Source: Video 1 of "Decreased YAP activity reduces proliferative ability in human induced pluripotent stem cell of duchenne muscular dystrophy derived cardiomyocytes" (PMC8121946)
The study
The authors compare cardiomyocytes made from iPSCs of a healthy control, of a patient with Duchenne muscular dystrophy, and of the patient line after genome editing. They examine the regulator YAP, proliferation and the actin cytoskeleton, partly by live imaging of actin.

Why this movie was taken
It is part of the basic description of the actin imaging method, using non-cardiomyocytes in the iPSC-derived cultures, filmed in connection with cell division; the stage shown is not stated. The iPSC line is not stated for this movie, and no treatment is mentioned. Red is LifeAct-TagRFP, which labels filamentous actin; no other marker is visible. Cells were on a glass-bottom dish, generally imaged about 24 h after seeding. Single panel, confocal microscope, 1 µm Z-slices, stated interval 1 min; the printed clock runs from 0:00:00 to 0:30:00 (h:min:s). Scale bar 10 µm.

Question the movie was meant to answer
How are actin filaments arranged in these cells, and does their arrangement or position change over time, and where?

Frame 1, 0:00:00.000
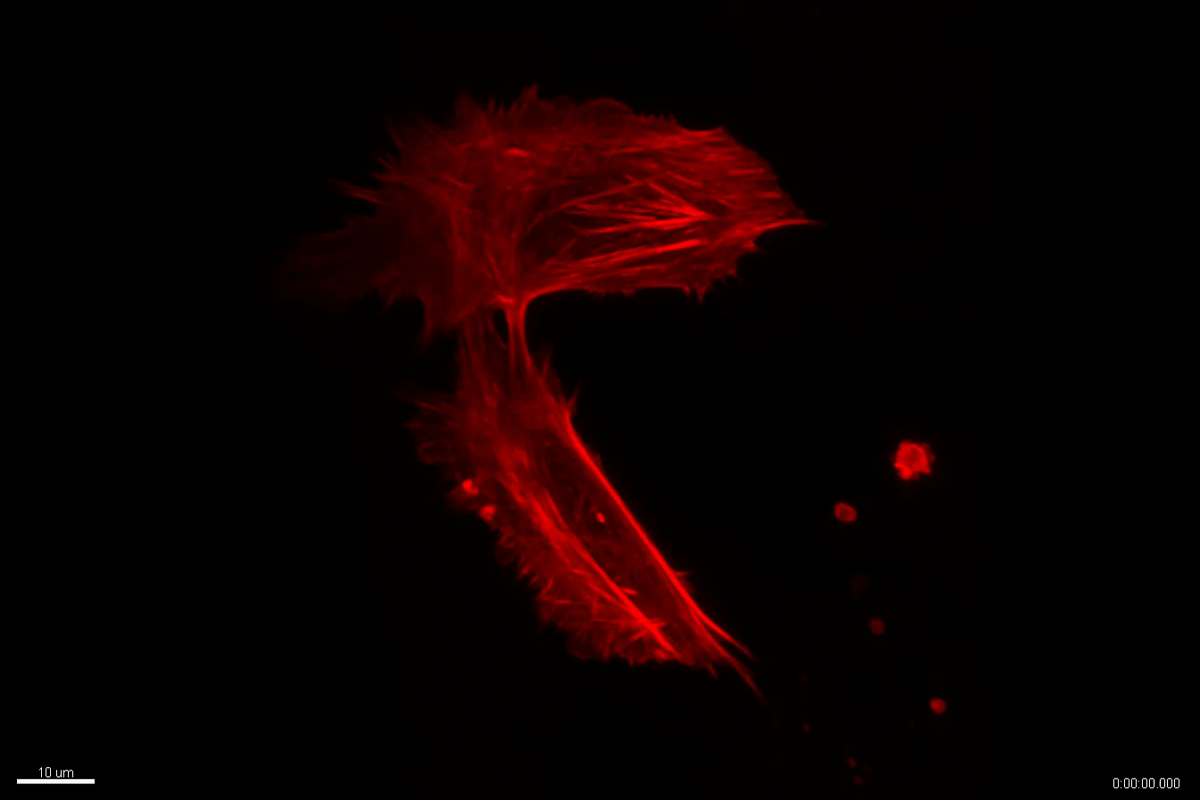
These non-cardiomyocytes support and spread themselves with actin filaments, which LifeAct-TagRFP reports. Actin polymerising at the margin pushes out lamellae and spikes, while myosin II, unlabelled here, normally pulls on bundled filaments anchored at focal adhesions, the stress fibres. Balancing growth, contraction and adhesion sets cell shape, and in other cells this network is largely dismantled for mitotic rounding and rebuilt as daughters respread. The movie asks which parts of it persist or move over 30 minutes.

At the start, two well-spread cell bodies are joined by a narrow neck of several parallel actin strands with a thin slit between them. The upper one carries stress fibres converging toward its pointed end; its other end is a broad, spiky lobe that fades into a dim lamella. Its smoothly concave border running into the neck suggests tension between anchored points. The lower one is elongated, with one thick cable along its straight free edge, a second bundle running lengthwise, and short spikes on the opposite, ruffled margin; its thin tapered tail may be a retraction fibre. No sarcomere-like striations appear, as expected for non-cardiomyocytes.

Neither body is rounded and no contractile ring is visible, so neither looks mitotic. They could be daughters respreading after division, with the neck a remnant of their connection, or simply neighbours in contact; one frame cannot decide. The small round bodies nearby are probably cell fragments.

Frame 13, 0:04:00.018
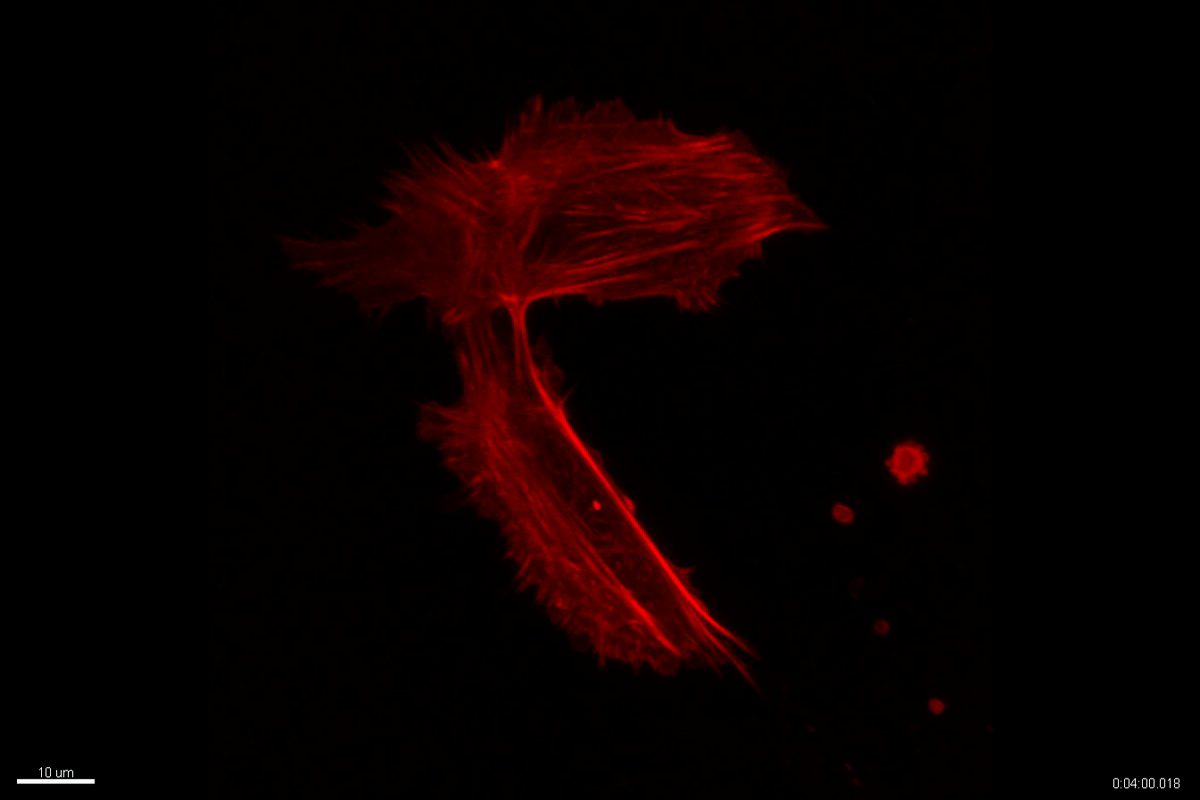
The cells keep their load-bearing actin framework while their margins bleb, a much faster process. In a bleb, pressure lifts membrane off the cortex, and actin then reassembles beneath it and myosin probably pulls it back; in other cells one cycle takes one to two minutes (PMC4632591), so these one-minute images catch single stages. A faint, actin-poor bulge swells beside the neck by 1 min and is a small, brighter knob by 2 min; another on the lower cell's free edge shows an actin rim at 3 min and has shrunk to a small bump by 4 min. The bright dots on its opposite margin may be retracting blebs too.

The cable along that free edge persists and now runs more continuously into the neck, consistent with tension shared across the junction. In the upper body the converging stress fibres look weaker. The isolated fragments dim over the same minutes, so bleaching explains part of this; the fibres lose somewhat more contrast than that, which could be remodelling or a small focus shift. Its upper margin is now notched, with an actin band running from there toward the neck, so this body may be two lobes or two overlapping cells. Blebbing often accompanies late division and respreading, but is not specific to them.

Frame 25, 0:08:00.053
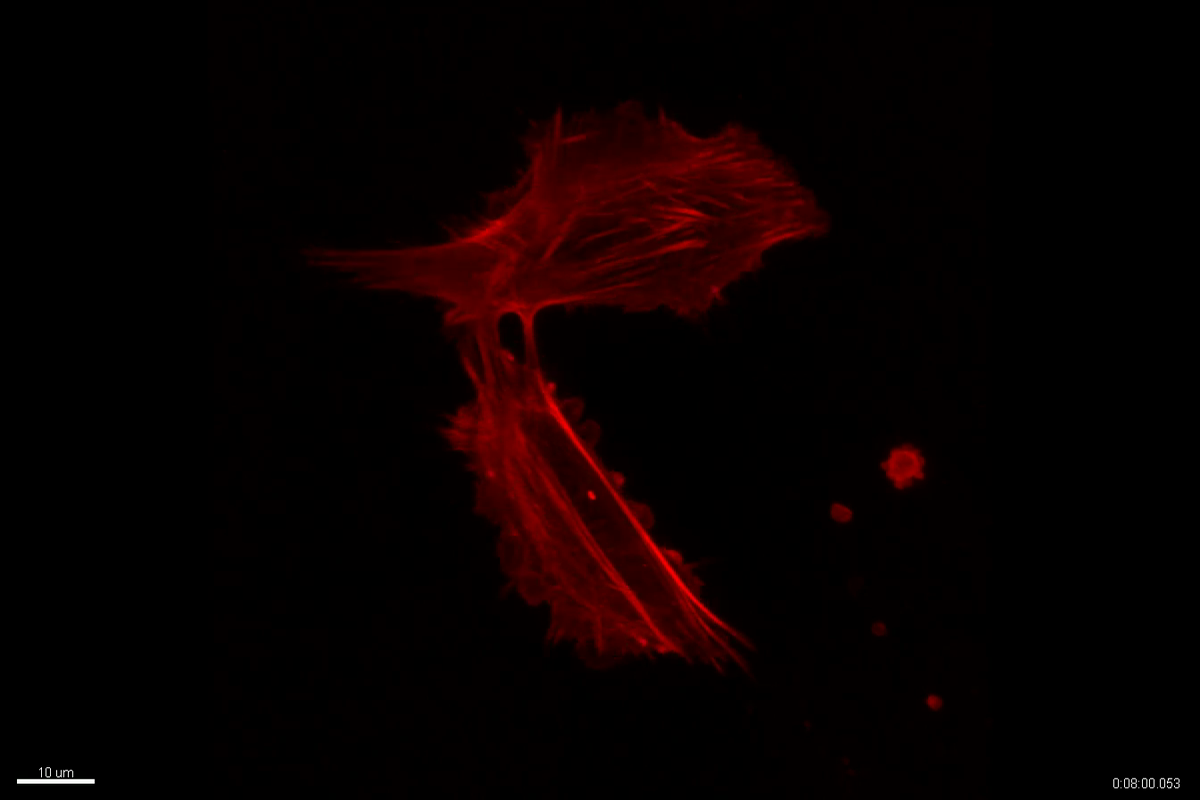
The cells are now pulling in more than they spread, with contraction apparently outpacing adhesion and protrusion. The tapered lobe of the upper body progressively loses its fan of spikes and narrows to a tail whose tip draws in by about 3 µm, while actin gathers along its newly concave edge. That shape is expected when adhesions between two anchored points let go and a contractile arc takes up the load. The lower cell's spiky margin also draws inward by 2–3 µm and becomes smoother and more bleb-like.

In the neck, the slit already present between the strands opens into a clear gap under an arched, actin-rich rim, though blebs swell into its lower end. By 7 min the outermost strand ends in a free tip on the lower cell, with only a faint sheet behind it still reaching the upper body. The contact is therefore being reduced strand by strand, but the neck still connects the two.

Blebs now come and go along much of the free edge, suggesting high cortical pressure or weak membrane-cortex attachment there, yet the cable beside them holds. This net retraction weakens the earlier idea of respreading daughters. Early rounding, ordinary retraction or light-induced stress could each explain it.

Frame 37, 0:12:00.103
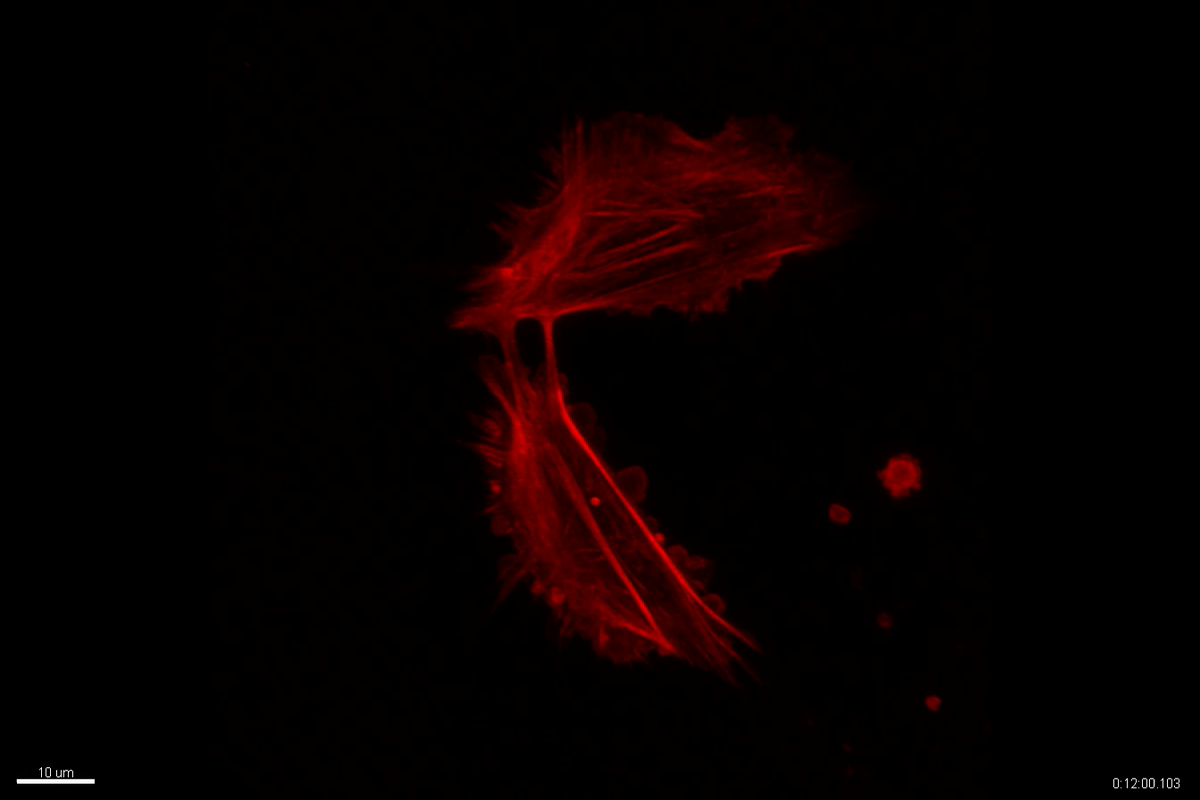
The upper cell lets go of its long tail, and the speed suggests that stored tension drove it. The tail shortens by about 5 µm by 9 min, then collapses another 13 µm into the body by 10 min. Adhesions at the tip probably failed under myosin pull, and the bright actin beside the neck by 10 min is probably compacted tail cortex. In that same minute the opposite end starts to move, gaining about 1.5 µm by 10 min and 5–6 µm by 12 min as a diffuse, fibre-poor margin, perhaps a new lamella. Rear release together with front advance is familiar from migrating fibroblasts, though focus could cause some of the blur.

The faint sheet behind the lower cell's free outer strand also lets go of the upper body, leaving that strand as a free spike, while two thinner strands still bridge a longer gap. Paired strands look more like stretched contacts than a single midbody bridge. The lower cell narrows and keeps blebbing, but its cable persists, now bent sharply into a strand, as expected under load. With stress fibres intact in both bodies, mitotic rounding becomes less likely.

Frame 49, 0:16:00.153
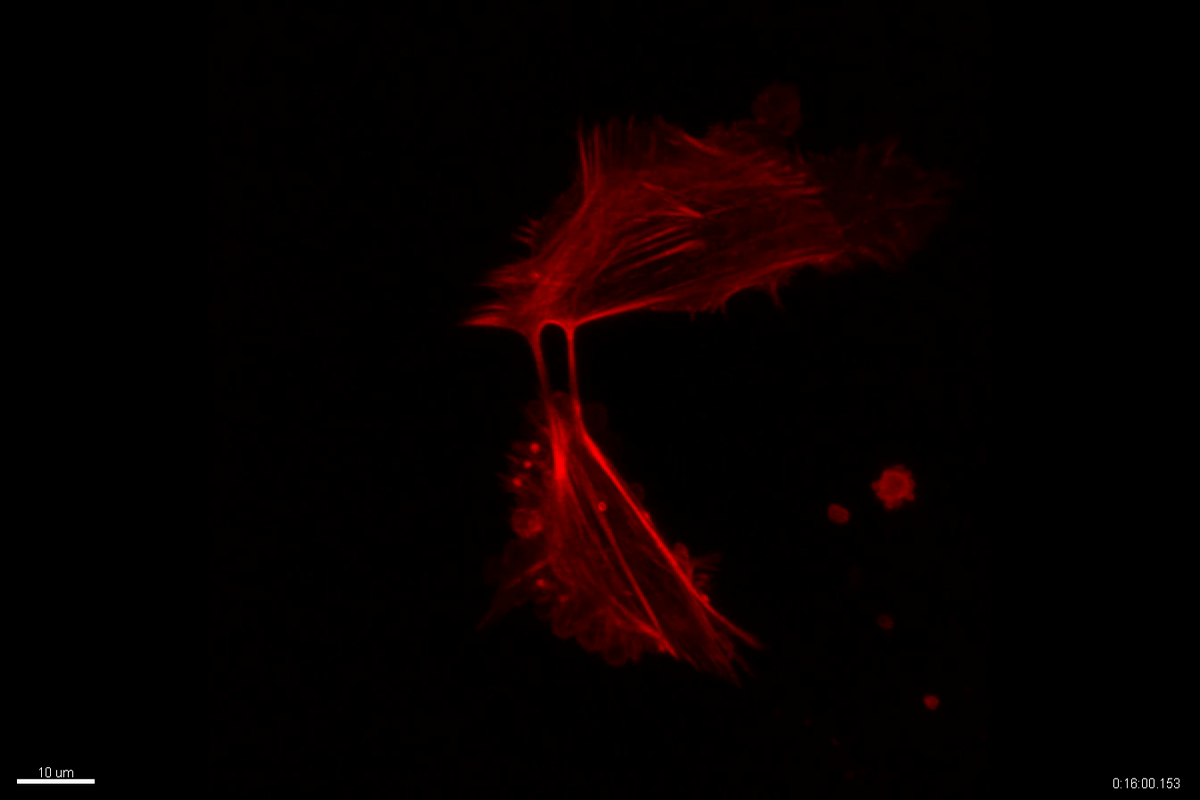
The upper cell is now polarised and advancing away from the neck, so the diffuse margin is real protrusion rather than only blur. Its front extends steadily by about 11 µm in four minutes as a dim, fibre-poor sheet with fine streaks, probably a thin lamella driven by branched actin assembly. Stress fibres stay in the body behind a distinct boundary, as expected if new adhesions have not yet matured enough to anchor them. Spikes left along its lower margin look like retraction fibres, and a small rounded, actin-speckled projection, either a bleb or a ruffle, stands out from its upper edge by 15 min.

The two neck strands lengthen slightly and their upper attachments shift 2–3 µm frontward, so the contact is being stretched and dragged without parting. The lower cell narrows toward them: its free spike is drawn in, and filaments gather into a bright bundle feeding one strand, probably aligned by tension. Its cable holds, still anchored at the far end, where the fibre tips stay within about half a micrometre. The inner lengthwise bundle thins and blebbing continues.

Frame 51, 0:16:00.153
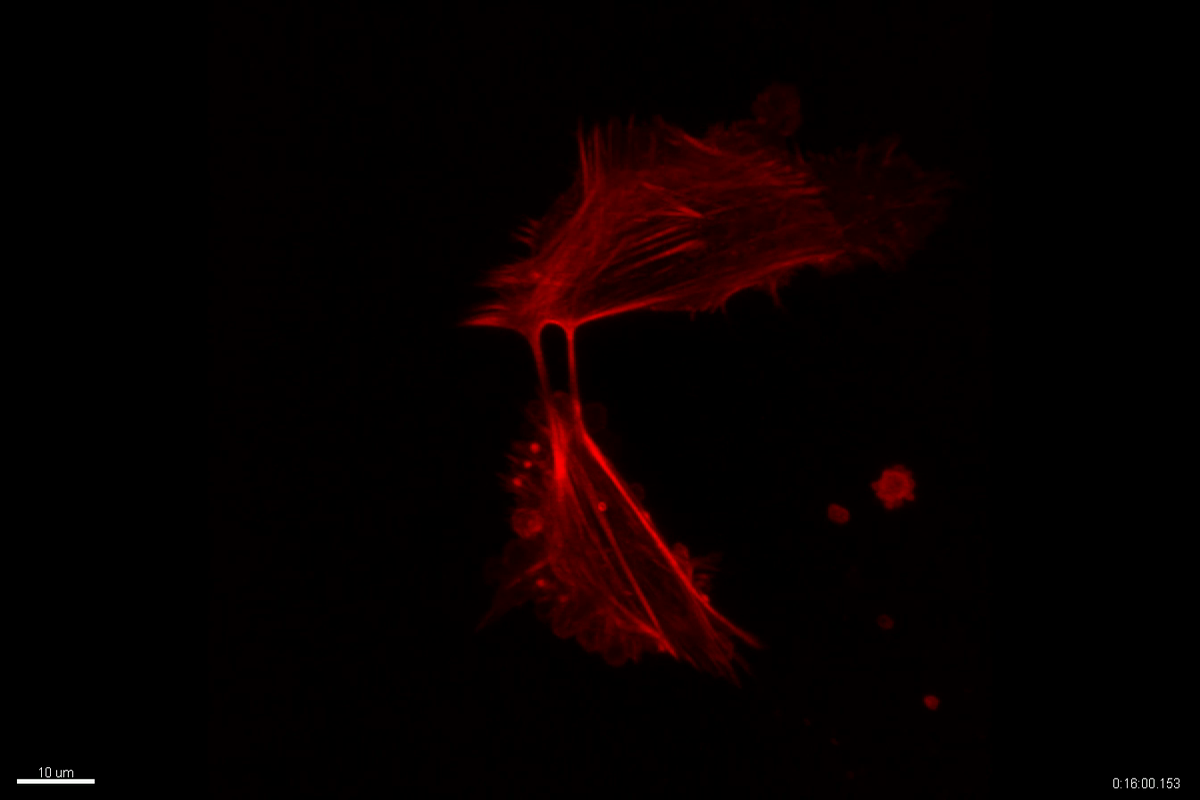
The cells have had no time to change: the printed clock still reads 0:16:00.153 and the actin pattern is the same, so this is the same time point shown again. It cannot be taken as a pause in migration, blebbing or stretching of the strands.

The held view does show how the upper cell is probably loaded at this moment. Its rear, beside the neck, gathers stress fibres into a bright convergence and ends in short pointed spikes, opposite the fibre-poor front. This fits a rear still held by adhesions and by the two strands while the front advances. Between the strand bases, the actin-rich edge forms a smooth arch, the shape expected of a contractile margin pulled taut between two anchored points. The tension is inferred from shape, since neither myosin nor adhesions are labelled.

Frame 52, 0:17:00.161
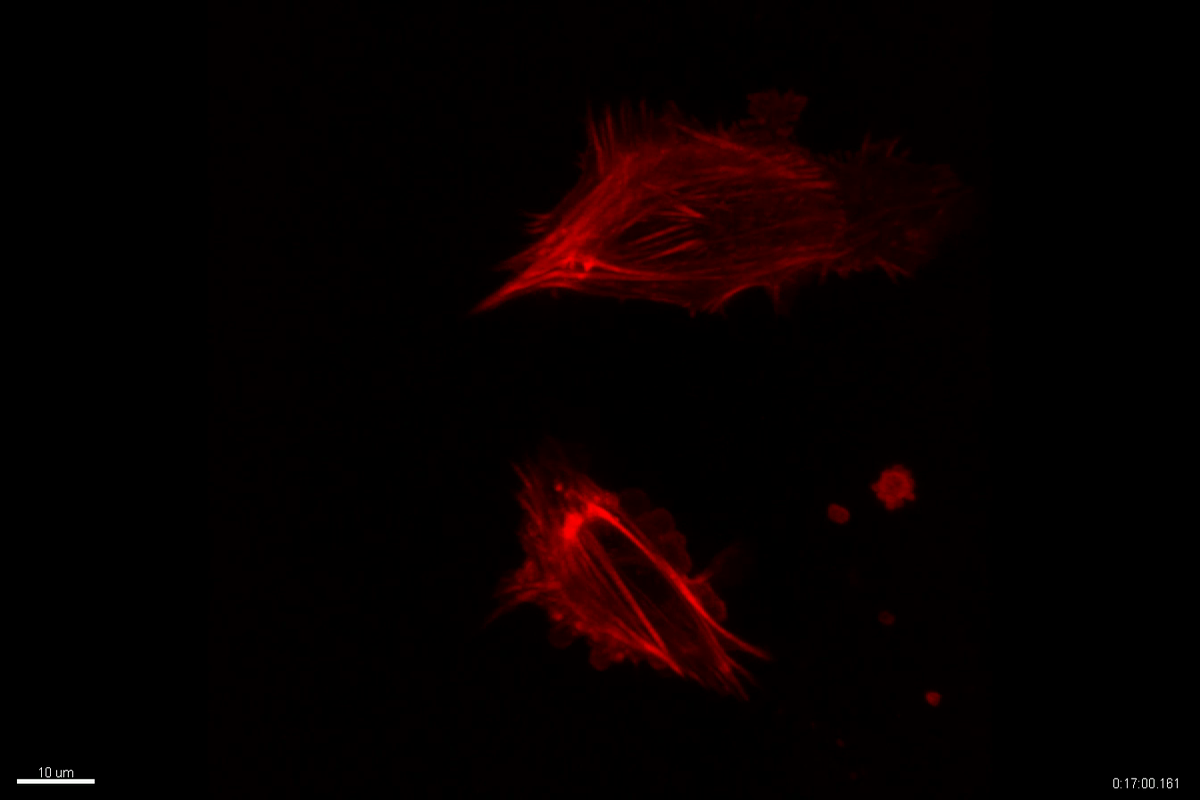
The two cells have separated: both remaining strands give way within one minute, and each cell recoils from the break. This is the best evidence so far that the contact was under tension, earlier inferred only from shape. The lower cell's strand bases snap back about 12 µm, condensing into a bright actin knot, probably compacted bundle and cortex. Its cable survives but now bows and loops into this knot, as expected after losing one anchor, with fine spikes, probably retraction fibres, beyond it. Its far end reacts in the same minute: fibre tips that had held still for four minutes slip about 2 µm outward, away from the lost contact, while a fragment on the dish does not move. The pull had therefore probably reached right across the cell. Blebs cluster along the cable's outer side, perhaps because rapid contraction raised pressure or loosened the cortex.

The upper cell's arch collapses inward by about 8 µm to small bright foci, and its taut lower margin relaxes outward. Its stress fibres now converge on a single pointed rear, probably still adherent, while the front advances another micrometre or two. Whether strand or junction failed first is unresolved at this interval; neither a midbody nor a ring is visible, so abscission is not demonstrated.

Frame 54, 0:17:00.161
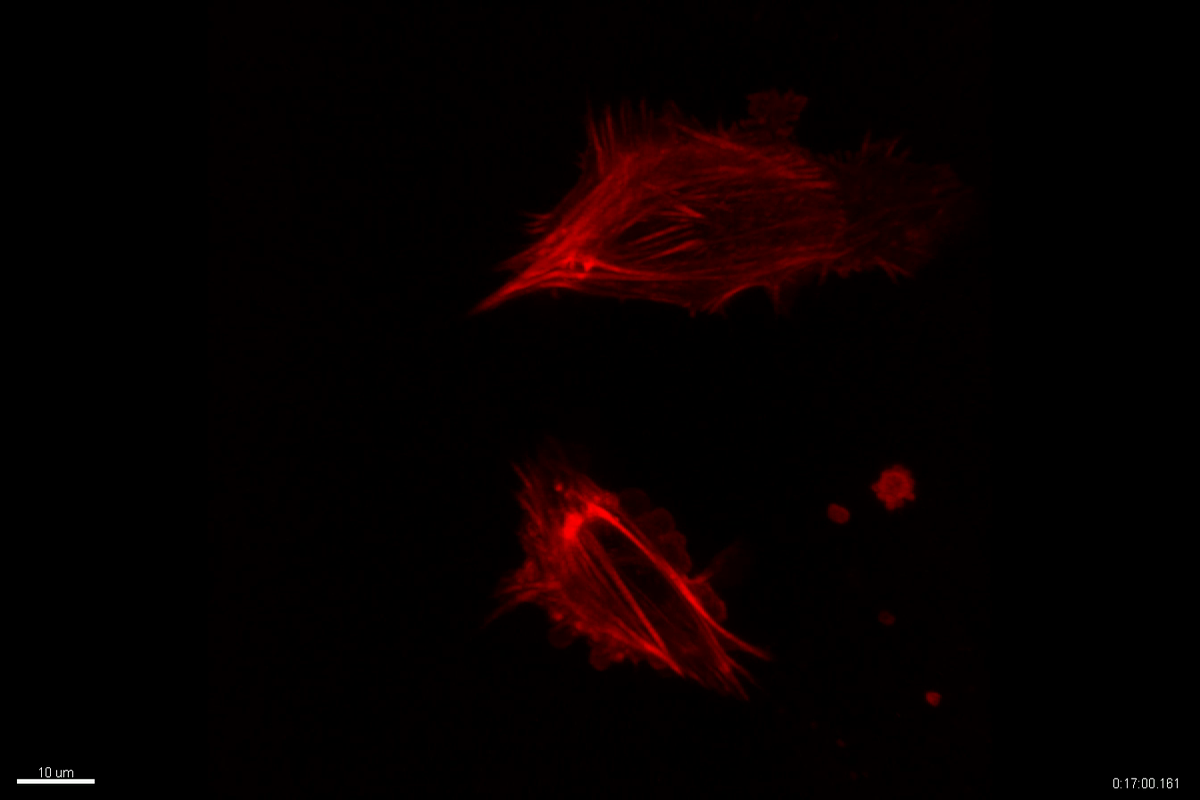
The cells have had no time to change: the clock still reads 0:17:00.161 and the actin pattern is the same, so this is the separation time point held on screen, not a pause after recoil.

The held view shows that losing the contact did not dismantle either cell's load-bearing actin. The lower cell's cable and inner bundles still run from the bright knot to splayed, pointed ends at its far side, where adhesions probably still hold them. They flank an elongated actin-poor region that may contain the nucleus, though no nuclear marker is present. Blebs line both long margins, so the membrane-cortex disturbance is not confined to the cable's side.

The projection on the upper cell's upper edge now has a flat, ragged, spiky rim, which fits a small ruffle or local lamella better than a bleb.

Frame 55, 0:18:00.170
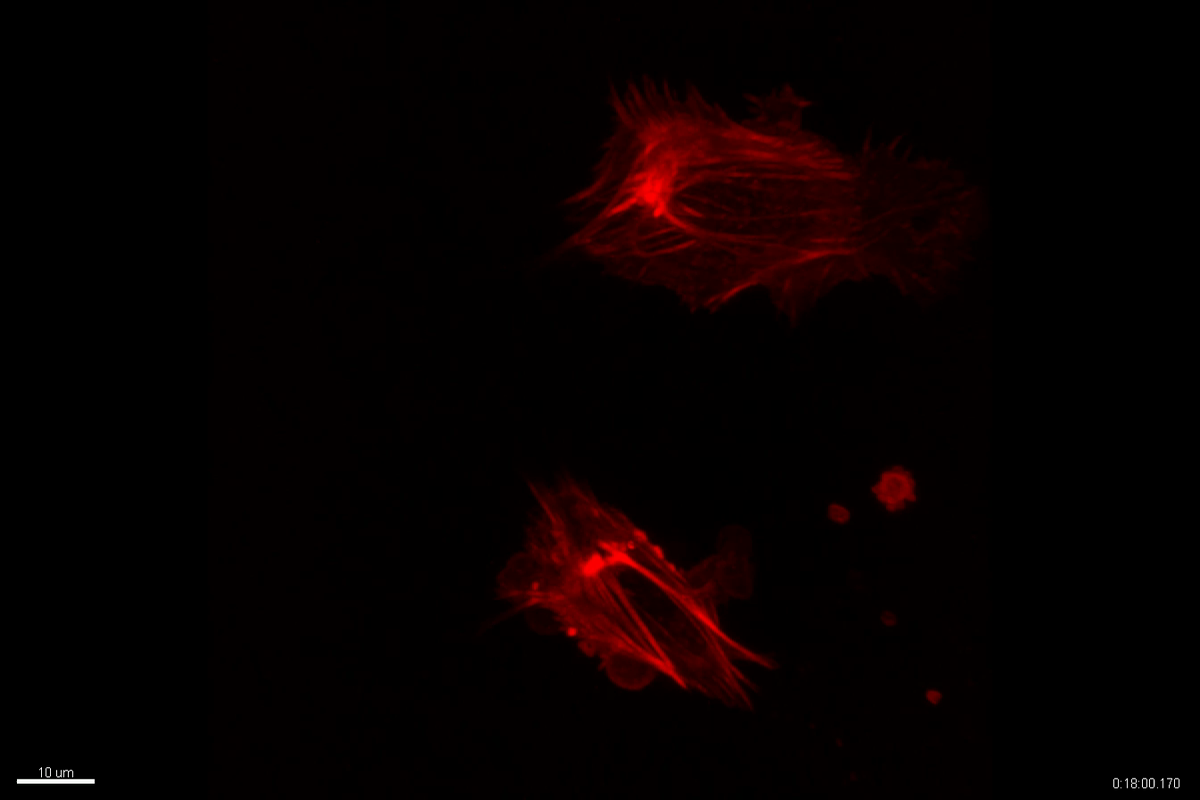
The upper cell now releases its rear, one minute after losing the contact. Its pointed tail pulls in by about 13 µm, and the actin convergence moves a similar distance into the body and brightens into a knot. The front gains only 1–2 µm, so this is recoil of a stretched rear rather than faster migration. Adhesions there probably failed under myosin-driven tension once the strands no longer shared the load. Fine spikes trail behind the knot, probably retraction fibres, and a stress fibre that ran nearly straight now curves around an actin-poor oval, perhaps the nucleus, much as the lower cell's cable did after its own recoil.

The lower cell keeps contracting more slowly: its knot slides another 5–6 µm toward the far end, whose fibre tips slip only a further 1–1.5 µm outward. Blebs along the cable shrink to small bright bumps, as expected when actin reassembles under the membrane, while larger ones swell on the opposite margin and a faint bulge grows beside the cable. Cortical pressure therefore still finds weak sites.

